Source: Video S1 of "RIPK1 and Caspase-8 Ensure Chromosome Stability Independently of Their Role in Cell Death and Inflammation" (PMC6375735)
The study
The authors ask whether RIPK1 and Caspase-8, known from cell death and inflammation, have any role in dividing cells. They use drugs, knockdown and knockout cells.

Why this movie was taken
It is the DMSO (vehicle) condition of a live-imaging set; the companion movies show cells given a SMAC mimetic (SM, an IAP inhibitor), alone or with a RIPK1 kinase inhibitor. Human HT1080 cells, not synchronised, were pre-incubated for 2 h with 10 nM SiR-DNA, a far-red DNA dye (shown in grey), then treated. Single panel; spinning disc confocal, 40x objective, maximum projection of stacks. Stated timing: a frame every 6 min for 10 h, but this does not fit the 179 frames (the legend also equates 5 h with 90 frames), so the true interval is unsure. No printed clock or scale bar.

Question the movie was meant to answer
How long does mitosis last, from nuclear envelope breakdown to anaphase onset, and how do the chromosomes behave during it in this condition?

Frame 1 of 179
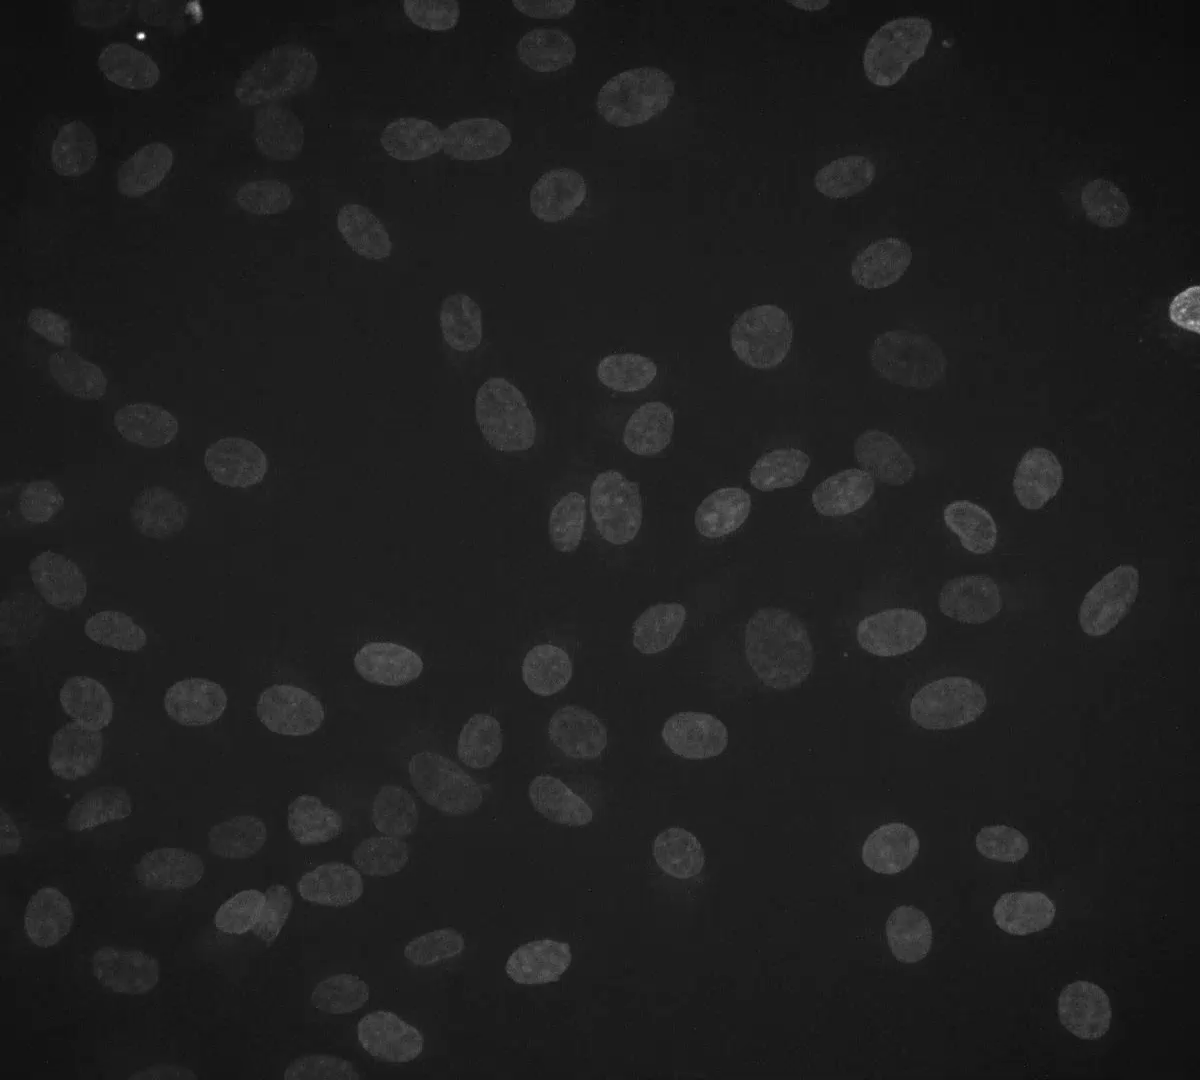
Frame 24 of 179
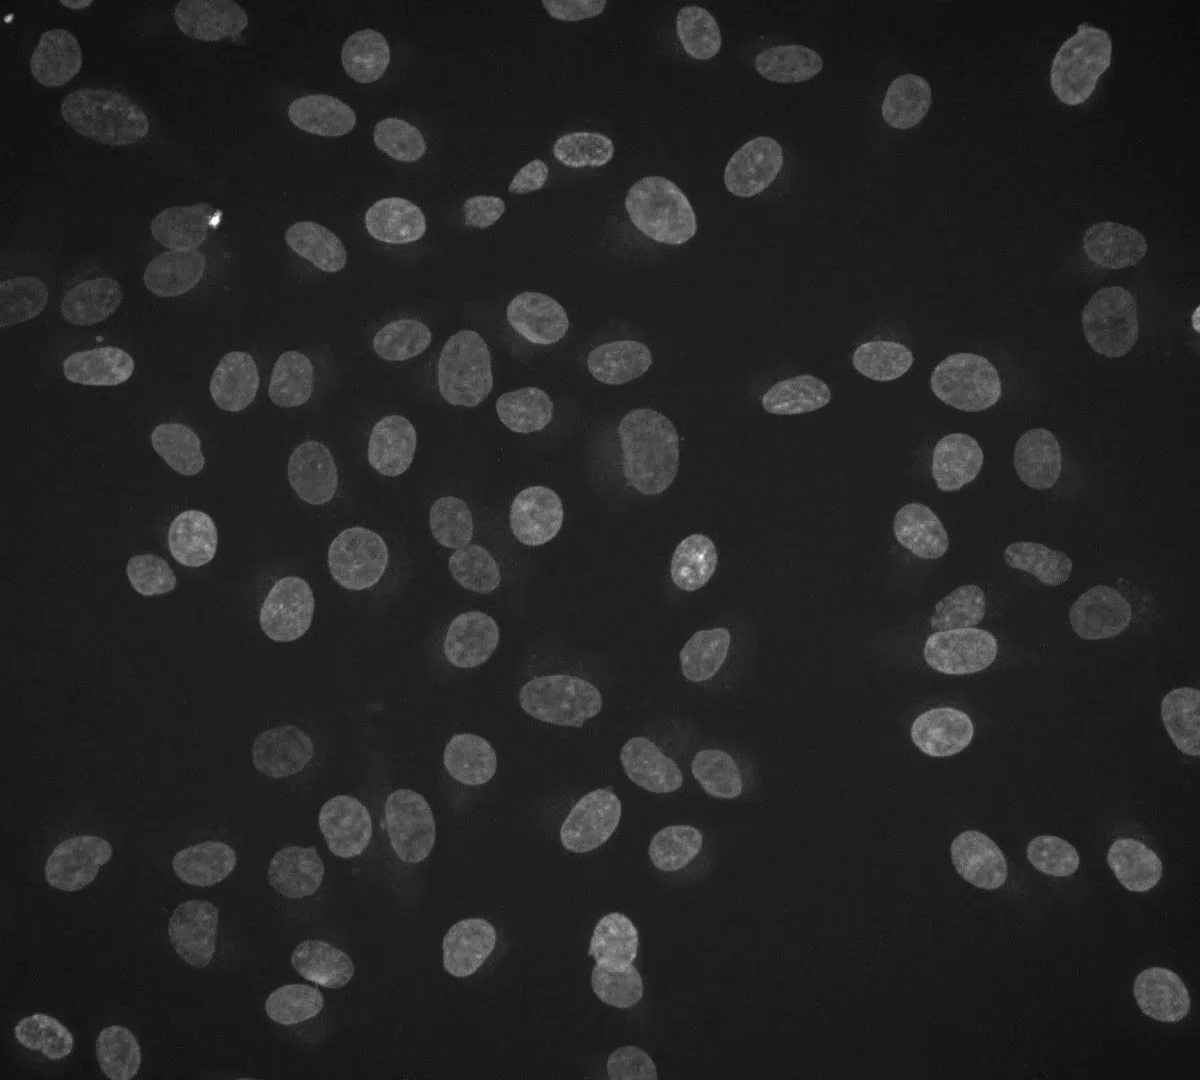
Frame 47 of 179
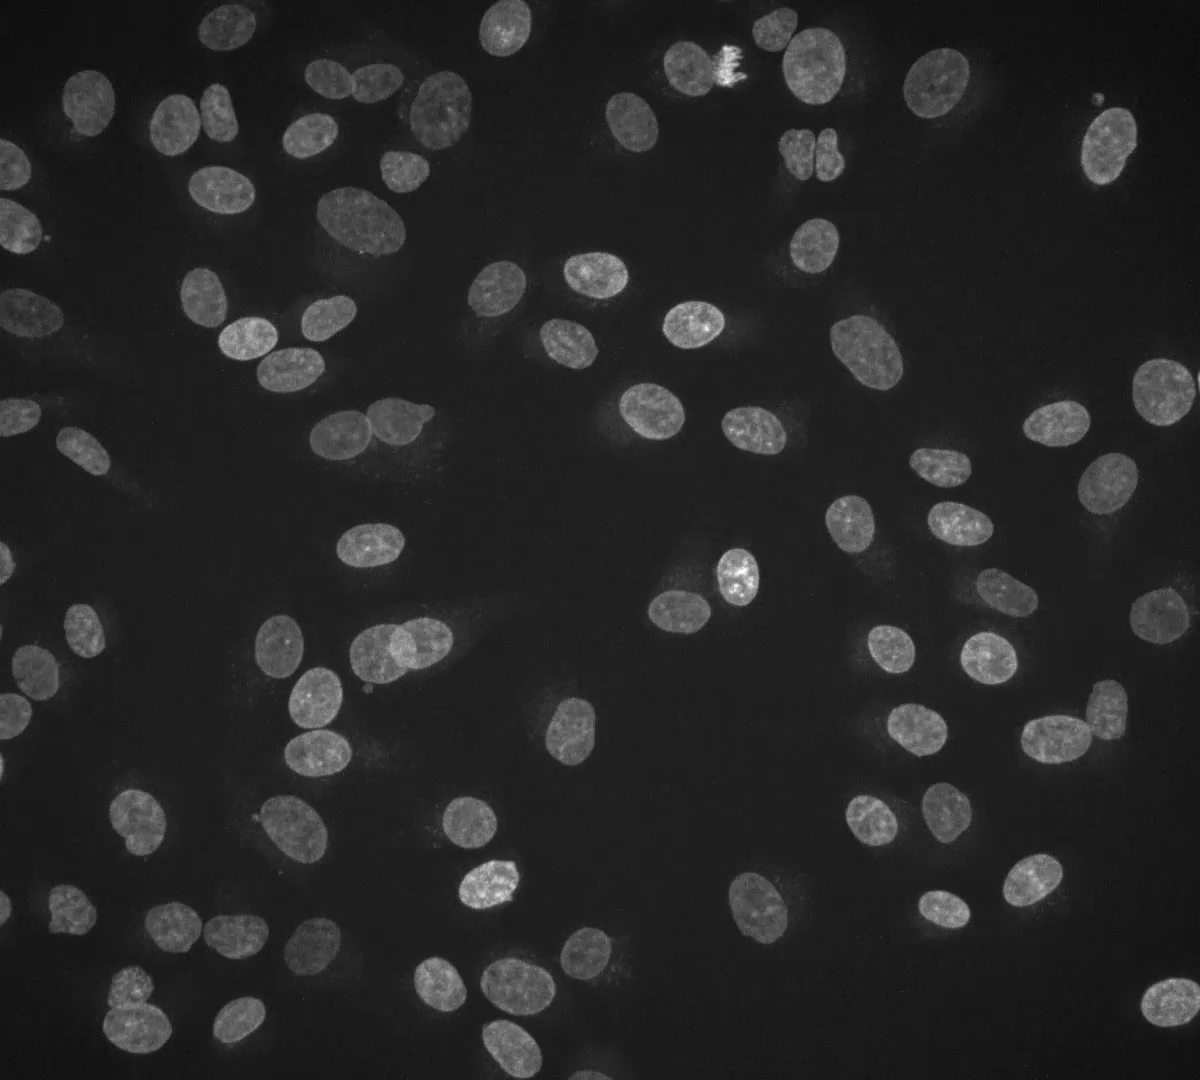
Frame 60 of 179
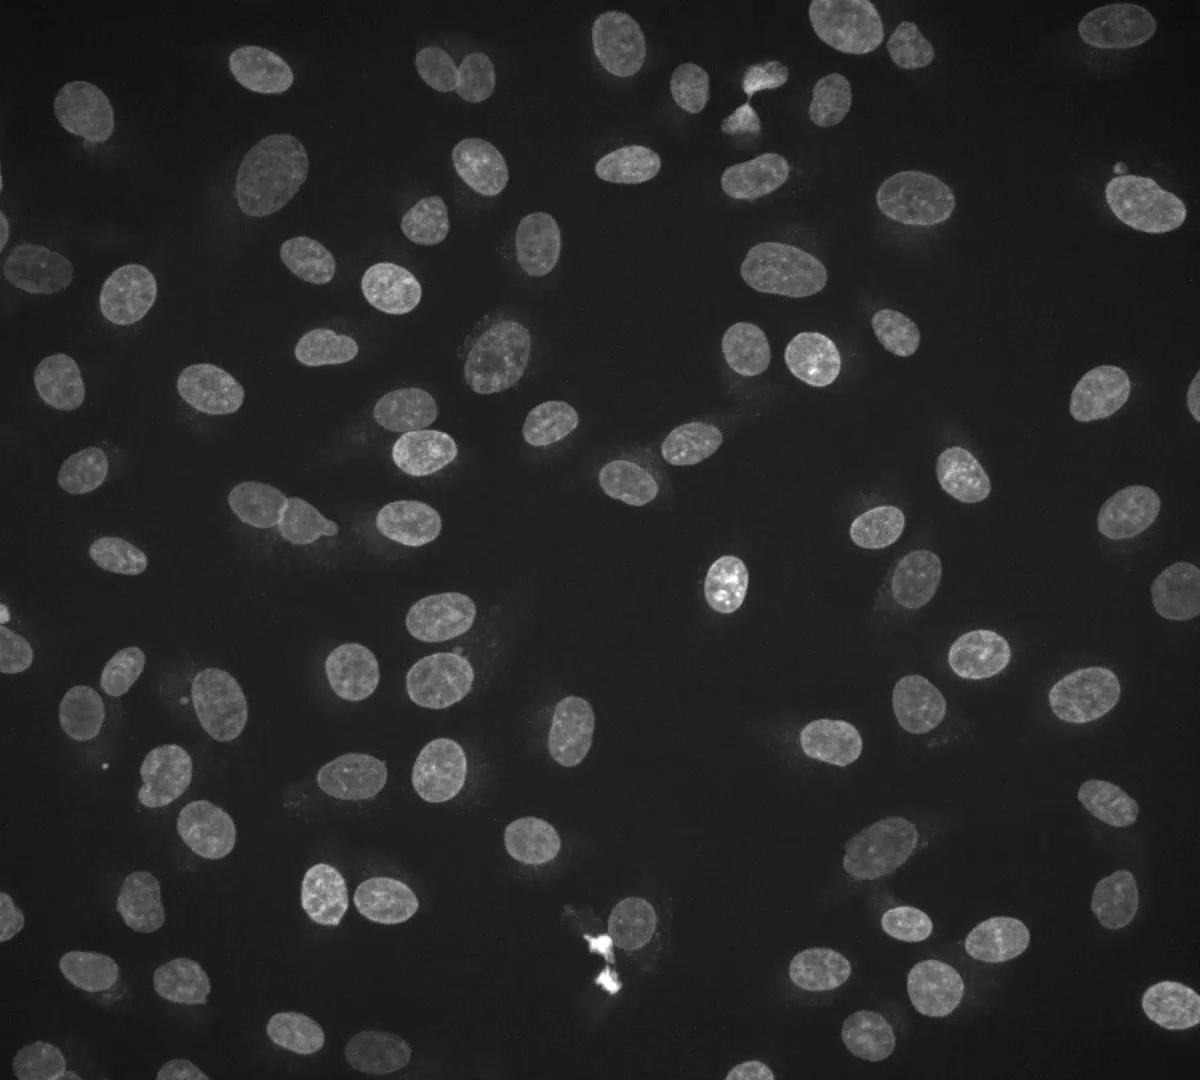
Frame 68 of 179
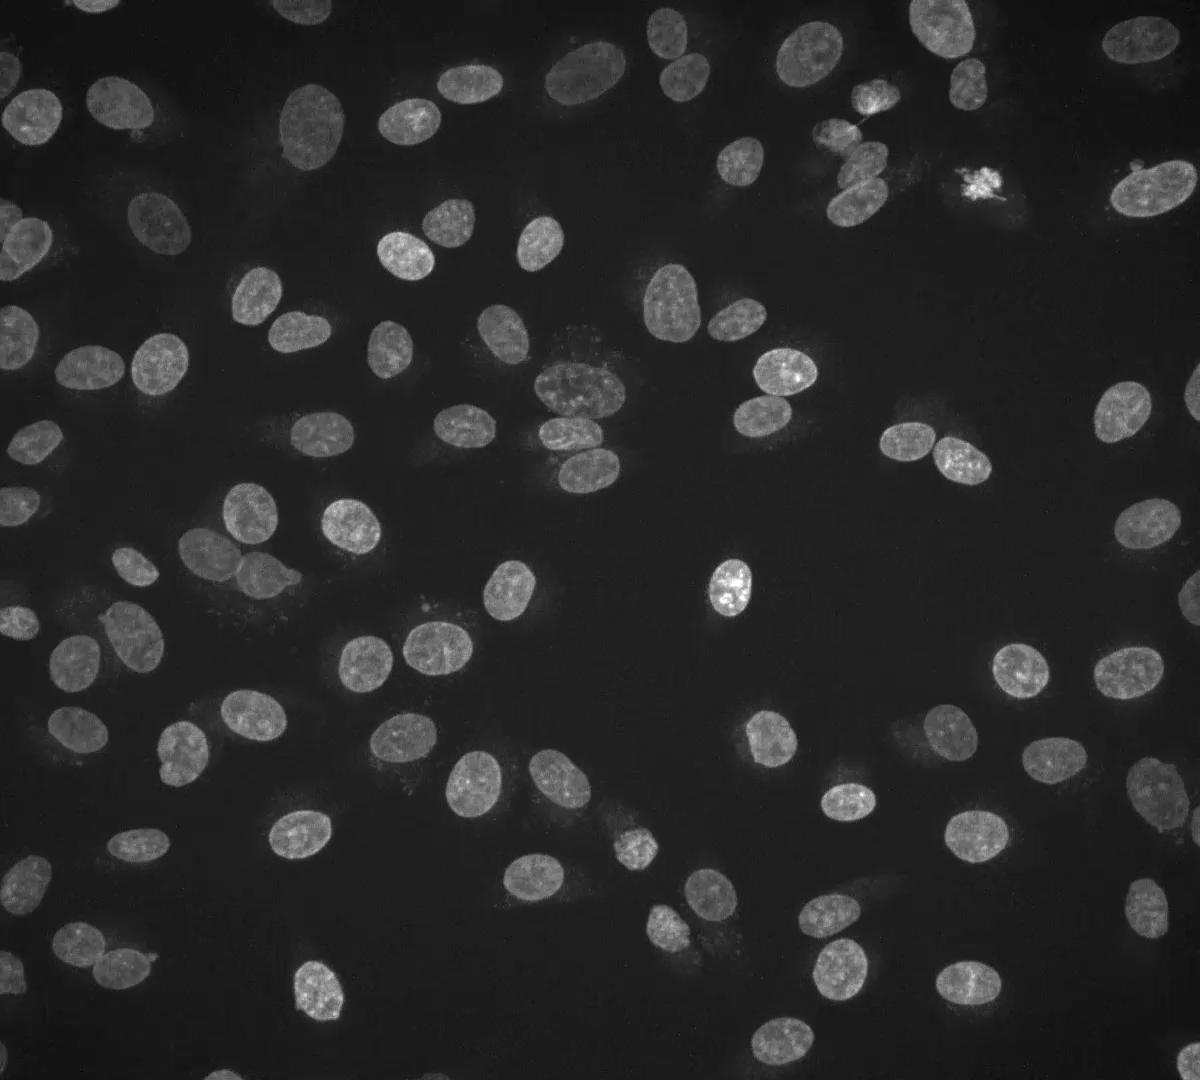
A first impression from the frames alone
Metaphase plate tips end-on in the last frame before anaphase, in several unrelated cells. Four separately timed divisions show the plate as a hollow ring or rosette one frame before two sets appear. The rings at 16 and 31 are visible in the sheets; 7 and 59 come from the notes. The sisters then part within the image plane, so the spindle would have to tilt toward the optical axis and return within about one interval. Random viewing angle should not place this view so regularly at the last pre-anaphase frame. It could be a spindle rotation tied to anaphase onset, or a very early anaphase seen obliquely. The notes describe each case but do not treat it as a pattern.

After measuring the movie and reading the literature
Ring before separation: two of four already split
Just before the two chromosome sets come clearly apart, four dividing cells show a rounded mass that resembles a plate tipped to face the viewer; in two of the four it is measurably two sets already parting, seen from the side, and in the other two a flat projection cannot decide.

The decisive test, plate angle in the z stacks, cannot be run, and the best substitute leaves two of the reader's four cells undecided.

The shape sequence is real in 4 of 4 cells: a narrow bar, one frame of rounded mass, then two separate sets. The question is whether the rounded frame is a plate turned to face the viewer or a plate already split and seen from the side.

A split plate should be thinnest across the spindle's equator. I searched every direction for a central dip, without using the later direction of separation. Eleven rosette frames from three cells earlier in mitosis, where the chromosomes look face-on, never exceed 0.19. Of eleven pre-separation masses from three movies, five exceed it (0.50-0.99): A, B and three in mmc3. In all five the dip falls within 1-16 degrees of the axis on which the sisters then part. These are early anaphases. The mmc3 examples also divide into parallel halves at a simple threshold.

The other six, including C (0.12) and D (0.09), look no different from rosettes. I still lean to early anaphase for C and D (about 70% and 60%), because the bar's in-plane normal beforehand lay within 14 degrees of the later axis. This is weak: a tilt and return could do the same, and three other events differ by 23-34 degrees. The mass is also narrower than the bar in 9 of 10 usable events, but a face-on rosette of cell D is narrower still (30-33 against 44 pixels), so that measure does not discriminate. Texture did not either. Cell D does turn from rounded to edge-on within one interval earlier in its mitosis.

Is it regular? By eye, 7 of 10 main-movie divisions show a widened frame, 2 do not and 1 is unclear. That is frequent for a brief stage, and whether chance sampling explains it depends on a frame interval the paper gives inconsistently. It is not universal, and it occurs in all three movies.

Why the split rings look closed is inferred. In RPE1 cells the kinetochores of chromosome 1 are 7 um apart in early anaphase while its arm ends are 1 um apart (PMC11346515), so trailing arms would bridge the rim.

The paper's Fig 5C pictures a rounded mass one frame before separation in an SM cell, and Fig S5 adds no comment. Nothing here requires a spindle rotation at anaphase onset. It is contradicted in A and B, and neither shown nor excluded in C and D.

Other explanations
1. Spindle tilts to the optical axis at anaphase onset and returns. For: 2 of the 4 reader's cells and 6 of 11 measured masses look like rosette controls, and cell D does turn from rounded to edge-on in one interval earlier (f55>56). Against: contradicted in 5 of 11, including A and B; 2 of 10 main divisions show no rounded frame. Under 3% for A and B, about 20% for C, 25% for D; as a rule for all divisions, under 5%.
2. Ordinary rolling of a cell, not tied to anaphase. Not separable from 1 in C and D; about 10-15% each.
3. Frame blending or compression. Judged by eye only: neighbouring nuclei are single and sharp in the rounded frames. Under 2%.
4. Selection by the first reader. Only small: 7 of 10 main divisions do show some widened frame, 2 of 10 do not.

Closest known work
Nearest: PMC11346515 (opened, passages). Volume EM of RPE1 mitosis: in early anaphase the kinetochores of chromosome 1 are 7.01 um apart while its telomeres are 1.01 um apart, so a closed barrel outline is expected. Same: the stage and the trailing arms. Differs: fixed, other cell type, no projected outlines. Left as new: nothing for A and B beyond seeing the stage in HT1080 films; C and D are undecided.
PMC8629432 (opened, passages): 4.7 s light-sheet tracking of RPE1 kinetochores through anaphase onset; no chromosome outlines; passages read do not address tilt.
PMC5839792 (opened, passages): rotation then oscillation of spindles before anaphase in Xenopus epithelium; nearest work on spindle motion and anaphase onset; not the tilt proposed here.
PMC5832872 (not opened, search hit): prometaphase rosette.

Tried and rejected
Texture direction: not discriminating. Fibres lie 70-83 degrees from the axis in A, B, mmc3 f18 and f30, 3 in C, 56 in D; equatorial-rim texture along the axis is +0.29 in C and D but +0.30 in a rosette control. Narrow-strip dip: C 0.17 and D 0.13 against controls up to 0.29. Extent across the axis: moves the right way in 9 of 10 but a control fails it. Summed intensity rises 1.18-1.27-fold from bar to mass in A-D; both ideas allow this. Automatic pair detector: many false interphase pairs, so used only to nominate cells. E f49 bar measurements discarded because a neighbour nucleus was included. Physical lengths and sampling odds not computed: no scale bar, and the interval is inconsistent.

